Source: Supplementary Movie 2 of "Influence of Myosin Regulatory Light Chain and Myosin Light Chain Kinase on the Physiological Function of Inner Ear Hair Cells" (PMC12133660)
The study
The authors apply inhibitors of non-muscle myosin II and of myosin light chain kinase (MLCK) to the bullfrog saccule and examine hair-bundle stiffness, spontaneous movement and transduction; they also test hearing in mice.

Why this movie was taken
It belongs to a set of three high-speed recordings (before drug, during drug, after washout). This one was taken 60 min after treatment with 4 µM ML7, an MLCK inhibitor; the printed label reads "60 min after ML7". The saccule was dissected, its otolithic membrane removed, and mounted in a two-compartment chamber with perilymph below and endolymph above. It was viewed from above through a 60X water-immersion objective; no stimulus is described. The image is greyscale transmitted light, with no fluorescent marker. Single panel. Stated camera rate 1000 frames per second, duration 8 s; the file has fewer distinct frames than that implies, so the interval between frames is uncertain. No scale bar or clock.

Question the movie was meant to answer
Does the hair bundle move spontaneously under this condition, and if so, how much and with what pattern?

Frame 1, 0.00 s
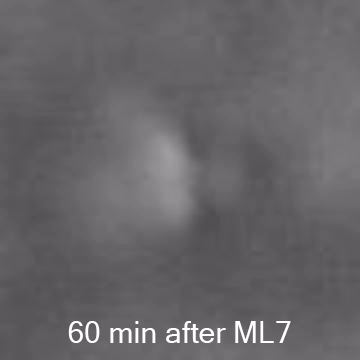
A single hair bundle on a bullfrog saccular hair cell is seen here from above, 60 min into ML7, freed from the otolithic membrane that would normally couple it to its neighbours and load it. In this organ, a bundle is a staircase of several dozen actin-filled stereocilia beside one kinocilium, with tip links pulling on transduction channels. Earlier work shows that in low-calcium endolymph such bundles can oscillate unprompted: channel gating makes the bundle mechanically unstable, while calcium-regulated adaptation motors, probably myosin-1c, repeatedly reset tip-link tension. Spontaneous motion therefore reports a live, energy-consuming transduction apparatus.

ML7 tests a different myosin pathway. MLCK phosphorylates the regulatory light chain, activating non-muscle myosin II; blocking it could alter tension in the actin-rich cell apex or in the bundle itself, changing stiffness or the operating point for oscillation. Off-target kinase effects are possible.

The bundle still stands as a compact cluster with one crisp flank, so an hour of drug has not visibly splayed or collapsed it. In other bullfrog recordings from above, the tallest row appears as an elongated bright feature because the stereocilia pipe light, with the kinociliary bulb as a grey circle beside it (PMC3313926). The flank and the faint round patch next to it match that arrangement, so the patch is probably the bulb and marks the tall edge. One frame cannot show whether the bundle is oscillating; displacement of the flank toward or away from the bulb will be the readout.

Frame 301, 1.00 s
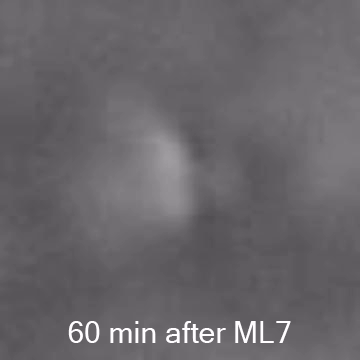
The bundle holds one position throughout this interval: its tallest row stays on the same line, with a wobble of under half a percent of that row's length and no jump. The bundle also stays compact, so the stereocilia remain together.

This is a pause, but one second of it does not prove that the bundle is silent. In other bullfrog saccular preparations, spontaneous oscillations are typically 20–100 nm at 10–80 Hz (PMC3313926), so very small movements could hide in the wobble, and a slow oscillator could simply be dwelling in one of its two states. If the bundle is quiet, altered apical or bundle tension may have moved it out of the unstable range where channel gating and adaptation keep each other cycling. Tip-link loss or general rundown could look the same; recovery after washout, or any abrupt active step, would argue against them.

The patch that I take for the kinociliary bulb also keeps its place, which says nothing yet about whether it is attached.

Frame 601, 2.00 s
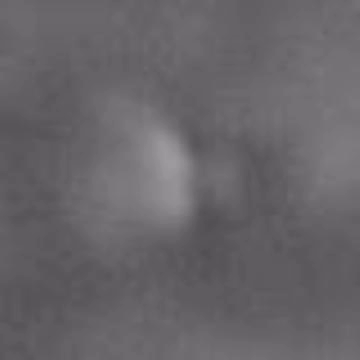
The bundle again keeps one resting position through this second: its tallest row stays in place and the stereocilia remain compact, with neither jumps nor slow drift above the small wobble. A fast, regular alternation between two separated positions would have shown by now; an oscillator with dwell times longer than two seconds would not.

The absence of drift suggests that tip-link tension and the elastic stiffness of the stereociliary pivots are in near-steady balance. Altered myosin II tension under ML7 could probably hold the bundle for long periods on one side of its unstable range, but so far this cannot be separated from damaged tip links or a bundle that was already quiet.

The faint patch beside the tallest row recurs in the same place, which fits a real structure, probably the kinociliary bulb.

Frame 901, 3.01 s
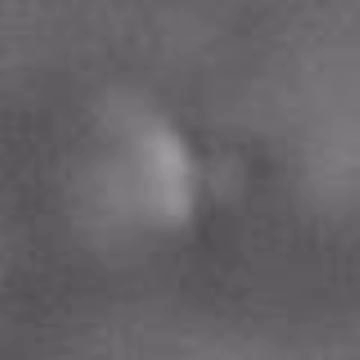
The bundle now makes its first clear active movement. From about 2.11 to 2.17 s the tallest row moves away from the faint patch by roughly 4–5% of its own length, stays there for about 0.2 s, then goes most of the way back between 2.32 and 2.36 s and settles by about 2.44 s. It rests at its former line for the remainder of the interval. The blurred surroundings do not shift, so the preparation as a whole has not moved. With no stimulus described, a fast departure, a hold and a fast return look like one cycle of spontaneous oscillation, in which channels gate together and motors reset tip-link tension.

The patch makes the same excursion with the tallest row. It is therefore mechanically coupled to the bundle, which strengthens its identity as the kinociliary bulb and makes the outward step a move toward the short edge. In the usual model that is the direction expected when channels close, and the return is their reopening; the long rest beside it would then be a mostly open state. That would reverse the pattern reported in other bullfrog bundles, where oscillations were scored as excursions toward the kinocilium from a closed-channel position (PMC3591416). The assignment of open and closed is an inference, as no current is recorded here.

Steps like these make wholesale loss of tip links, or a bundle run down to passive elasticity, unlikely.

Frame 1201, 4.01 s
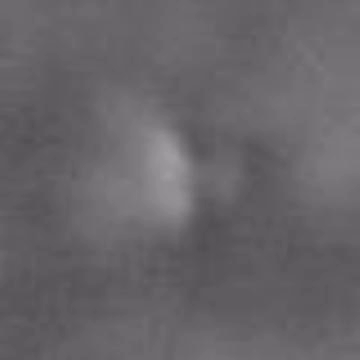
The hair bundle stays at its resting line through a fourth second, and its stereocilia remain compact. Any displacement is within the small wobble, about a tenth of the earlier excursion.

This pause follows a full out-and-back step, so it is the long dwell of a slow, intermittent oscillator rather than evidence of a dead bundle. The bundle has returned to the same line on the kinociliary side, which suggests that a stable balance of tip-link tension and pivot stiffness lies there and that the displaced state is visited only briefly. If the resting side is the open-channel side, the adaptation motors are probably failing to pull the bundle back into closure quickly, but with one cycle seen so far that is a guess.

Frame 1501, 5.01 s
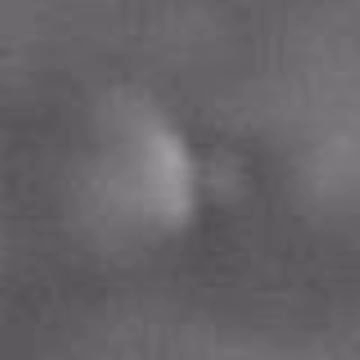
The bundle repeats its excursion. Its tallest row leaves the resting line from about 4.35 to 4.42 s, again away from the kinociliary bulb and by nearly the same distance, stays displaced for about 0.17 s, and returns, mostly between 4.54 and 4.58 s with a slower tail to about 4.66 s. The bulb moves with it and the surrounding tissue does not. It is then at rest to the end of the interval.

A second event of the same size, direction and duration, about 2.3 s after the first, makes chance flicker or a shift of the preparation untenable: the bundle switches between two preferred positions. While displaced it creeps slightly further out, and after the fast return it eases the last quarter of the way home. In the usual model, the fast phases are channels closing and reopening together. The slow outward creep would be motors climbing and rebuilding tip-link tension, and the slow final approach would be motors slipping as calcium enters. So the channel-and-motor cycle probably still runs under ML7, but rarely.

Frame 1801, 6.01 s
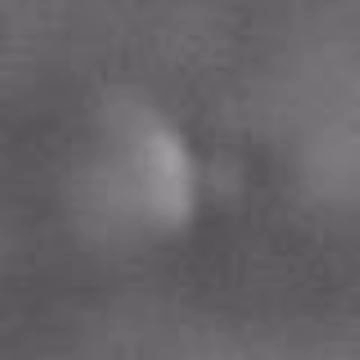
The bundle stays at its resting line, close to the kinociliary bulb, through a sixth second, with its stereocilia still compact. No excursion occurs; the wobble remains about a tenth of the size of the two earlier steps.

Stillness here is not complete immobility. A free-standing bundle is always jostled by thermal motion, which for bundle stiffnesses measured in other frog work amounts to a few nanometres, and a faint shared tremor of the preparation may add to the wobble. The bundle is therefore dwelling in the same state for longer than a second, as it did before each earlier step. Such long dwells broken by brief, full-sized steps would fit a bundle poised so that noise occasionally tips channel gating and adaptation through one cycle. ML7 could probably produce this by changing myosin II tension, but the cause remains open.

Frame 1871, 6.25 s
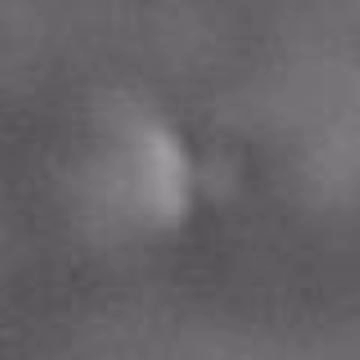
The bundle steps out for the third time. Its tallest row holds the resting line until about 6.12 s, covers most of the distance away from the kinociliary bulb by 6.14 s, then creeps slightly further and is still displaced at 6.25 s. The size and direction match the two earlier excursions. The bulb moves with the row and the surrounding tissue stays put, so this is movement of the bundle itself.

This departure is the sharpest of the three, taking only about 15–30 ms for its main part, which fits a cooperative change in channel gating better than slow motor action. If the bulb marks the tall edge, the bundle has jumped toward its short edge, the direction expected when channels close together and their gating springs tighten. The creep that follows is what motors climbing to rebuild tip-link tension would produce. The step comes about 1.75 s after the previous one, a shorter wait than before, so the events are intermittent rather than clocked.

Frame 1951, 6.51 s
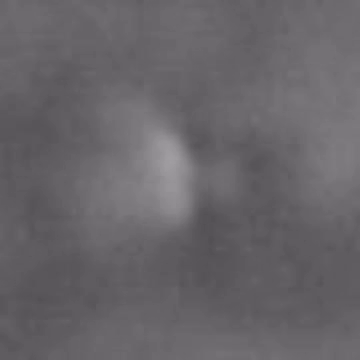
The bundle completes its third cycle. Its tallest row stays displaced, creeping slightly outward, until about 6.30 s. It then goes about two thirds of the way back toward the kinociliary bulb within about 30 ms, and eases over the remaining distance by about 6.43 s. The displaced position was held for roughly 0.18 s, close to the two earlier excursions. The bulb returns with the row.

In the usual model, channel closure jerks the bundle toward the short edge, adaptation motors rebuild tip-link tension, and channel reopening throws it back; calcium entering through the open channels then makes the motors slip, and the bundle relaxes a little further toward the tall edge. The return seen here has both parts, a fast throw and a slow tail. The match supports this cycle, though the fast and slow phases would look the same in mirror image if the polarity were wrong, so the open and closed labels rest on the identity of the bulb.

The similar duration of the three displaced phases suggests that motor climbing sets how long they last, whereas the much longer rests seem to end irregularly.

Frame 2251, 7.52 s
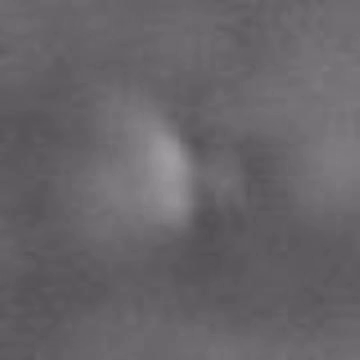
The bundle makes no excursion over this second: its tallest row stays close to the resting line near the kinociliary bulb, with a wobble slightly larger than in some earlier pauses but far smaller than a step, and the stereocilia remain compact.

The pause again exceeds the roughly 0.2 s that the bundle spends displaced, so the asymmetry between the two states persists. The displaced state has been left quickly each time, while the resting state outlasts it about tenfold. In a bundle whose channels and motors cycle, that would be expected if tension or calcium regulation now favours the resting side, so that only occasional fluctuations carry the bundle across the unstable range. Whether ML7 caused this bias cannot be read from this interval.

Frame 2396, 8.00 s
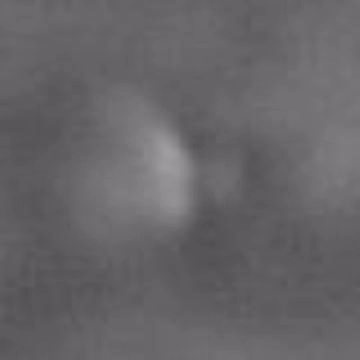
The bundle ends the recording at its resting line near the kinociliary bulb, with only the small wobble and no excursion in the last half-second; the stereocilia remain compact. It has been still since the third cycle ended at about 6.4 s.

Over 8 s, then, the bundle an hour into ML7 oscillates rarely rather than not at all. It makes three full-sized, similar excursions away from the bulb, starting near 2.1, 4.35 and 6.1 s, and spends about 92% of the time in one state. Each excursion is a coordinated switch between two positions, so tip links and channel gating probably survive, and simple loss of transduction is a poor explanation for the long pauses.

Reduced myosin II tension may have shifted the bundle's operating point toward one side of its unstable range, lengthening that dwell. If the bulb marks the tall edge, the favoured side is the one with channels open. A channel-current or stiffness measurement would be needed to confirm that state, and off-target kinase effects of ML7 remain possible.

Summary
In the bullfrog saccule, tip links couple the stereocilia to transduction channels. Earlier work shows that channel gating combined with calcium-regulated adaptation motors can make a free-standing bundle oscillate unprompted. ML7 inhibits MLCK, so it probably lowers non-muscle myosin II activity. That could alter tension in the cell apex or bundle and shift the bundle's operating point.

Here, an hour into ML7, the bundle stays compact and rests for most of the 8 s at one line close to the faint patch that is probably its kinociliary bulb. It leaves that line three times, at about 2.11–2.44, 4.35–4.66 and 6.12–6.43 s. Each time the tallest row moves away from the bulb by about 4–5% of the row's length, holds for about 0.2 s with a slight outward creep, and returns with a fast step and a slow tail. The bulb moves with the row while the surrounding tissue does not. Between these cycles and after the last one the bundle is still, apart from a wobble about a tenth as large.

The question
Yes, the bundle moves spontaneously under ML7, but rarely. There are three excursions in 8 s (about 0.4 per second), starting 2.3 and 1.75 s apart. About 92% of the time is spent on the side toward the bulb.

The companion recordings, which appear to show the same bundle, give the comparison. Before treatment it made about 20 brief excursions in 8 s (about 2.5 per second), each lasting about 0.09 s and directed toward the bulb, so only about 23% of the time was spent on that side. After 60 min of washout it switched about twice per second and divided its time almost equally. The distance between the two positions was similar in all three. ML7 therefore goes with less frequent switching and a reversed preference between the two states, and not with smaller steps; frequent switching returns on washout, though not with the original dwell pattern.

Amplitude in nanometres cannot be measured without a scale; if the bright row is a few micrometres long, the steps are very roughly 100–200 nm. Typical bullfrog oscillations are 20–100 nm at 10–80 Hz (PMC3313926), so this bundle's pattern is slow on the file's clock, and the absolute rates depend on that clock being right. Very small or fast oscillations could still be hidden in the wobble.

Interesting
First, the bundle's preference reverses between recordings: before treatment it visits the bulb side briefly, while under ML7 it lives there. If that side is the open-channel side, ML7 may have raised the resting open probability and left the bundle held near open. I am confident of the change in dwell times and less so of the open-channel reading. Recording transduction current together with bundle position would test it, and gentamicin should abolish the steps if channel gating drives them.

Second, the slow creep while displaced and the slow tail after each return fit the adaptation motors climbing and slipping between fast gating steps. The displaced time varies little (0.17–0.23 s), so motor climbing may set it, while the long rests may end by chance. Three cycles are too few to be sure. Longer recordings, with calcium changed to alter motor speed, would test whether the two dwell times respond separately.

Third, the faint patch follows the bundle during every step, so it is attached to it, and its appearance matches kinociliary bulbs described in this organ (PMC3313926). It therefore probably marks the tall edge and gives the movements their polarity. Deflecting the bundle with a fibre toward the patch while recording channel current would confirm this.

